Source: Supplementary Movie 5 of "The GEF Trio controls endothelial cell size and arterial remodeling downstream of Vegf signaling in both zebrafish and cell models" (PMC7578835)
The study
The authors use zebrafish embryos and cultured human endothelial cells to ask what sets the diameter of growing arteries, changing Vegf-family signals, blood flow and regulators of the actin cytoskeleton.

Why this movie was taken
It follows one arterial intersegmental vessel (aISV) in the trunk of a living embryo that overexpresses placental growth factor (plgf), a ligand of the Vegf-binding receptor Flt1, in muscle (plgf musc). A companion movie shows a wild-type embryo. Tg(fli1a:lifeactEGFP) labels F-actin in endothelial cells; in this single greyscale panel the signal appears dark on a light background. The plgf transgene also makes eGFP in muscle, which may add to the background. Confocal time-lapse, 44 frames, printed clock 28 to 48 hpf (hours post fertilization), so about 28 min per frame if evenly spaced. aISVs lie between the dorsal aorta and the DLAV. The printed scale bar is 25 µm (the written description says 20 µm).

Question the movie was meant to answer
How do the shape and size of the vessel and its endothelial cells change over time in a plgf-overexpressing embryo?

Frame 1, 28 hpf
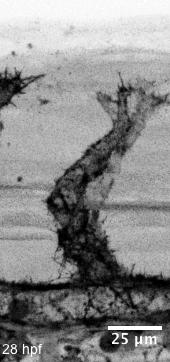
An arterial intersegmental vessel is being built from endothelial cells that have left the roof of the dorsal aorta and are climbing between the somites. In zebrafish generally, a Vegf-responsive tip cell leads, stalk cells follow, and neighbouring sprouts join dorsally into the DLAV; the stalk then opens a lumen, carries flow and adjusts its diameter. Flt1 normally acts largely as a Vegf trap, so Plgf made by muscle, by occupying Flt1, probably leaves more Vegfa free to signal through Kdrl in endothelium. The movie can test whether that excess alters vessel calibre and endothelial cell shape and size; wider vessels could come from larger cells, more cells, or both.

At 28 hpf the vessel is still a sprout. Its leading end splits into F-actin-rich processes with fine filopodia, although the palest branch may belong to a deeper vessel, such as the one on the opposite side of the body, caught in the same view. A neighbouring sprout reaches out at the same level, but no continuous DLAV joins them. The stalk bends partway up and is broad near the aorta, about 20 µm, where Lifeact is dense and filopodia also project sideways, so protrusive activity is not confined to the tip. Paler areas within the stalk could be early lumen, nuclei or thin cytoplasm; without a junction or flow marker, neither perfusion nor cell number can be established here.

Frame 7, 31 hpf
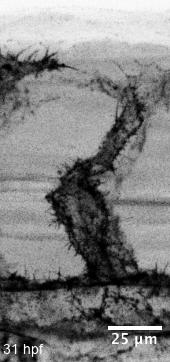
The sprout is shifting from a branched, searching structure to a stalk with two distinct calibres. Below the bend, endothelial cells have rearranged from a patchy, irregular mass into a more even, broad column, roughly 20 µm across. Lifeact is dense along its flanks and paler inside. That pattern fits cells aligning around an opening lumen, but nuclei or thinner cytoplasm could also produce it, and perfusion is still unproven. Above the bend the stalk has slimmed to about half that width, so cell material is probably unevenly shared, perhaps because cells remain stretched behind the tip.

Dorsally, the fork has simplified, and one thin arm now reaches toward the neighbouring sprout, which has advanced with its own filopodia. The gap has nearly closed, as expected before DLAV anastomosis, though a stable junction is not resolved. Short filopodia still stud the stalk and aortic roof, consistent with persistent Vegf signalling, but a wild-type comparison is needed to credit Plgf.

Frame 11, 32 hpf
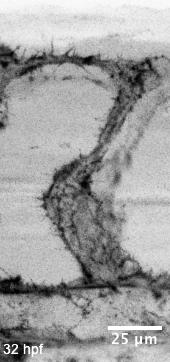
The sprout has joined its neighbour, giving this stretch of the DLAV its first continuous endothelial connection. The join was tentative: filopodia from both cells met, the arms drew apart slightly, then a thin bridge formed and thickened into an F-actin-rich cord still bristling with dorsal filopodia. In zebrafish generally, such contacts mature by building junctions and new apical membrane, which Lifeact alone cannot confirm here.

Below the bend, the stalk stays broad, about 25 µm, while the neck above narrows to roughly 5 µm, perhaps because cells there are stretched between the new dorsal anchor and the bulky base. The base looks paler, with a fine internal mesh, but muscle and aorta paled with it in this one view, so this is not evidence for flattening cells or a lumen.

Beside the root, a burst of long filopodia rose and then fell from view, leaving a small rounded pale compartment, possibly a vacuole or a gap between cells. Endothelium at the root therefore remained protrusive as the tip connected.

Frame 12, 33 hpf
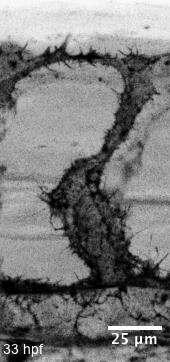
With its dorsal link made, the sprout is consolidating that connection while its base stays protrusive instead of settling into a smooth tube. The DLAV bridge persists as an F-actin-rich cord, a slender arm also runs toward the other neighbour, and the cells where they meet the stalk now form a compact, triangular junction. The neck is still only about 6-7 µm across at its narrowest and about 10 µm higher up, so cells there probably remain stretched between the dorsal anchor and the bulky base.

The base has not widened measurably, but filopodia bristle from both flanks and rise again beside the root, and at the bend thin processes curve around a pale gap, probably a filopodial loop around tissue. The rounded compartment at the root is no longer distinct. Persistent Vegf signalling could sustain this protrusive activity.

Lifeact looks stronger than in the previous view, but the whole field, muscle included, has returned to its earlier level, so F-actin content probably did not rise. The stalk's interior is dark again, which gives no support for an open lumen, and the elongated oval still outlined there could equally be a nucleus.

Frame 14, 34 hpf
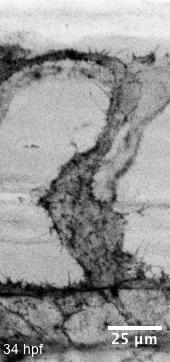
The artery holds its broad base and narrow neck, and little changed in this half hour that can be read as biology. The base spans about 30 µm, a modest rise from 27-28 µm, but its outline may include a fainter strip lying beside or behind the flank that faces away from the outer corner, so spreading of the basal cells is not established. Lifeact looks pale and finely mottled throughout, yet muscle and aorta paled with it, so this does not show cortical actin thinning. The oval outlined before is no longer traceable, and it supports neither nucleus nor lumen.

F-actin still concentrates at the pointed outer corner of the bend, near the likely horizontal myoseptum, where cells may be gripping matrix. The filopodial loop there has gone. Above, the neck remains about 7 µm wide at its narrowest and about 10 µm higher up, so it has not yet opened.

The DLAV bridge holds, but the arm toward the other neighbour is now interrupted, leaving an isolated fragment; retraction or faint signal could explain this. A curved, paler strand beside the neck now appears to reach the bend. The wild-type companion shows a similar strand resolving into a second vessel, so this is probably the intersegmental vessel of the opposite side of the body seen through the tissue.

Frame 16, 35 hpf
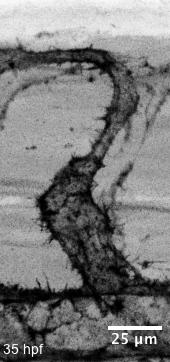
The basal endothelial cells are drawing F-actin into a firmer, tapering column while the segment above the neck begins to swell. The base is about 25 µm wide, with F-actin gathered along both edges and into lengthwise cables. A faint, ragged strip lies outside the dense flank that faces away from the outer corner, so the broader outline seen before probably included material beside the stalk. One cable continues past the aortic roof onto the side of the aorta. In the wild-type companion the artery's walls continue below the roof in the same way, so this is probably the vessel's own edge running down to its opening, although it could also bear tension. Curved actin lines divide the bend, now about 28 µm across; they could be boundaries between several cells or folds.

Dorsally, the DLAV bridge has broadened into a band with dense edges and a paler core, compatible with lumen opening. The upper stalk has widened from about 10 to 13-15 µm at its fullest, bulging away from the bridge, while the neck stays near 7 µm, so calibre is starting to rise above a persistent constriction. The other neighbour is reached only by faint threads. The strand beside the neck is fragmented and still runs parallel to the artery, as expected of a deeper vessel only partly captured.

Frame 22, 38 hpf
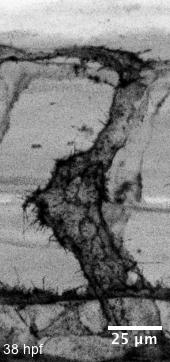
Endothelial material is being redistributed along the vessel, so the calibre difference is easing above the bend while the base slims. The neck has widened steadily from about 7 to 12 µm. The upper stalk first slimmed to 11-12 µm and then reached about 15 µm, with pale contents between thin edges, which strengthens the case for lumen opening there without showing flow. Below, the base has narrowed from about 25 to 21 µm while the bend has broadened slightly, to about 30 µm. Upward cell movement could link these changes, but so could local shape changes.

At the bend, cells spread toward the filopodia-rich outer corner. F-actin first thickened over its upper shoulder, then formed a cable along the opposite flank, probably bearing tension; shifting internal lines suggest cell borders rearranging. An actin-ringed oval below could be a nucleus or vacuole.

Beside the root, endothelial strands now link the flank to the aortic roof around a clear gap that has lasted since about 36 hpf, so cells there keep a standing contact as well as brief filopodia.

Dorsally, a connection to the other neighbour has re-formed, with dense actin at the joint. The DLAV bridge has thinned in part, so its lumen-like core was not stably open.

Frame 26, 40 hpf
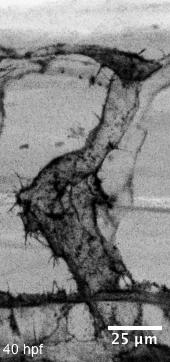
The upper stalk is maturing into a smooth, tube-like segment, while the bend widens and remains under active remodelling. Above the bend, endothelial cells have straightened their flanks and thinned their internal F-actin, leaving a pale core between fine edges about 14-16 µm apart. Calibre barely rose there, but the pattern lasted about two hours, making an open lumen more likely, though flow remains unseen. The neck has opened a little further, to about 14 µm.

At the bend, which has broadened from about 30 to 35 µm, cells smoothed the upper shoulder and replaced rounded outlines with a long internal line and thick actin bars, perhaps shifting borders or contractile bundles. The oval could not be followed, so calling it a nucleus or vacuole is unsafe. The outer corner keeps its filopodia, and an F-actin-rich spur has grown from the opposite flank. The base stays near 22 µm, so the vessel is enlarging unevenly. Beside the root, the clear gap persists inside its endothelial strands.

Dorsally, actin has condensed into a dense wedge at the DLAV joint, consistent with cells consolidating or crowding there.

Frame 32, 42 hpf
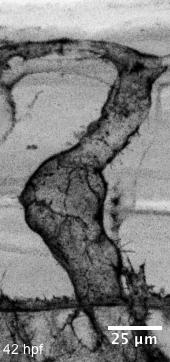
The endothelial cells are changing from a protrusive sprout into a smoother, wider tube with many cells around the bend. Over the first hour, thick actin bars there gave way to thin, continuous lines meeting at corners and enclosing broad polygons. These are probably cell borders, which makes my contractile-bundle reading less likely. Their repeated repositioning suggests neighbour rearrangement, and several cells seem to share this calibre, though fixed cell numbers or areas cannot be read without a junction marker.

The outer corner lost its filopodia and rounded, and the opposite spur withdrew, leaving separate actin-rich spots. The bend is now about 38 µm wide, the upper stalk about 20 µm and the neck about 18 µm, while the base near the aorta is about 25 µm. Lumen pressure could round the walls, but flow is unseen.

The dense dorsal wedge was not simply crowding: its sharp lower edge advanced roughly 15 µm down the stalk, suggesting F-actin-rich cells moved or spread ventrally, adding wall there; the stalk is widest behind that edge.

Beside the root, a separate F-actin-rich process has risen across the aorta since about 41 hpf and now touches the arterial flank with a tuft of filopodia. It is probably a venous sprout, since in zebrafish secondary sprouts from the cardinal vein regularly meet intersegmental vessels [PMC6737902].

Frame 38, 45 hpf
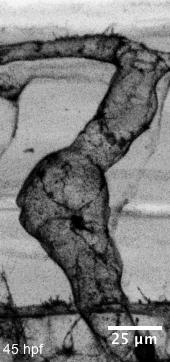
The vessel is still enlarging, most of all in its upper half. There, the front of F-actin-rich wall has moved about 10 µm further down the stalk, and the segment behind it has widened from roughly 20 to 25 µm. The paler neck below has widened too, from about 18 to 22 µm, and the bend from about 38 to 42 µm, while the base stays near 24-25 µm. Arriving or spreading cells could add the wall that permits this widening, but the neck grew before the front covered it, so lumen pressure or cell shape change may contribute.

At the bend, now rounder, endothelial borders kept shifting. Late in the interval, loose F-actin clumps condensed into one star-shaped focus with lines radiating from it, perhaps a contractile meeting point of several cells, or one cell rounding or constricting.

Beside the root, the probable venous sprout thickened across the aorta and stayed tethered to the arterial flank, with the gap between them widening, until about 44 hpf; within the next half hour it released and vanished. The contact had lasted some two and a half to three hours. In zebrafish generally, most future arterial vessels are joined only transiently by such sprouts [PMC6737902].

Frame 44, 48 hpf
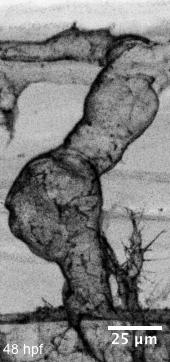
The artery keeps widening above the bend while a second sprout makes contact beside its root again. The upper stalk has gone from about 25 to 33 µm, and the neck from about 22 to 27 µm. The F-actin-rich edge between them first sharpened on both flanks, then dissolved, so arriving or spreading wall has probably merged with the neck. The adjoining DLAV broadened too. The bend has nearly stopped growing, at about 44 µm, and the base, if anything, slims to about 22 µm, so enlargement remains regional.

The star-shaped focus shrank, shifted toward the base and broke into border-like lines, favouring a transient cell rearrangement over a lasting contraction. From about 46 hpf an F-actin-rich bar thickened along the basal flank away from the sprout, and the wall pinched in above it, sharpening the step between bulging bend and narrow root. This could be a tense cell edge or a cell lying along the wall.

Beside the root, a low tuft touched the stalk, then grew within about an hour into a forked sprout: one arm lies along the arterial flank, the other extends filopodia toward the myoseptum. It is probably venous. This contact is only about two hours old, shorter than the first one lasted, so it cannot be called stable, and shared lumen is unproven.

Multiple border-like lines suggest that several cells share the wide wall, but separating cell enlargement from cell addition needs junction labelling and cell counts.

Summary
Vegf-family signals from the trunk guide endothelial cells out of the dorsal aorta. Plgf made in muscle probably occupies Flt1 and frees Vegfa for Kdrl, though this movie does not test that step. At 28 hpf the artery was a branched, filopodia-rich sprout with a root about 20 µm broad. Its tip joined a neighbour in the DLAV by 32-33 hpf, while the neck behind it stayed narrow, near 7 µm until 35 hpf. From 38 to 40 hpf the upper stalk became a smooth-edged segment about 15 µm wide with a pale core, probably a lumen, although flow was never visible here. Widening came in two places at different times. The bend grew early, from about 28 µm at 35 hpf to 38 µm at 42 hpf and 44 µm at 48 hpf. The upper stalk grew late, from about 20 µm at 42 hpf to 33 µm at 48 hpf. The root stayed near 21-25 µm after 35 hpf. By 42 hpf the wall carried thin, border-like actin lines, and filopodia had largely gone from the bend. A probable venous sprout touched the root at 42-44 hpf, released it, and touched it again from 46 hpf.

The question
The movie answers this partly. Vessel shape is clear: an uneven, protrusive sprout (28, 33 hpf) becomes a smooth, wide tube with a bulging bend (42, 48 hpf). Enlargement is regional: the upper stalk more than doubled in width between 40 and 48 hpf while the root hardly changed. The wild-type companion differs early and late. Its lower stalk is already slimmer at 28-30 hpf, about 12-13 µm, thins after the tip connects, and ends as a tube about 9 µm wide at 48 hpf. This fits an effect of Plgf, but it is one vessel per condition. Cell shape is only suggested. Broad polygons at 42 hpf imply that several flattened cells share the circumference, and their shifting borders suggest rearrangement. Cell size cannot be measured, because Lifeact does not mark junctions reliably, so larger cells and added cells both remain possible here. A review reports that in zebrafish Vegfr2-Trio signalling widens arteries by enlarging endothelial cells without more proliferation [PMC8467920].

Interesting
First, the root held near 21-25 µm while the bend and then the upper stalk swelled, and late on an F-actin bar and a sharp pinch marked the step between root and bend (46-48 hpf). The aortic connection may be mechanically restrained, or wall supply may differ along the vessel. I am confident of the pattern, not the cause. Tracking nuclei and junctions while reducing flow or actomyosin contractility would test this.

Second, an F-actin-rich wall front advanced ventrally from the DLAV joint (40-45 hpf), with the widest wall behind it, and then merged with the neck. Ventral movement would be against arterial flow. Earlier work disagrees on whether this is expected: one study found most arterial intersegmental cells polarised ventrally [PMC6737902], another found no cell migration in these arteries [PMC6294260]. Confidence is moderate; one spreading cell could look similar, and the neck widened before the front reached it. Photoconverting DLAV cells and imaging flow would distinguish these.

Third, a sprout beside the root touched the stalk for almost three hours, released it before 45 hpf, then made a second contact that was about two hours old when the movie ended. It is probably venous. Most future arteries pass through such a transient link in zebrafish [PMC6737902], so this one may also be temporary. A venous reporter, junction marker, injected tracer and longer imaging would test its identity and fate.

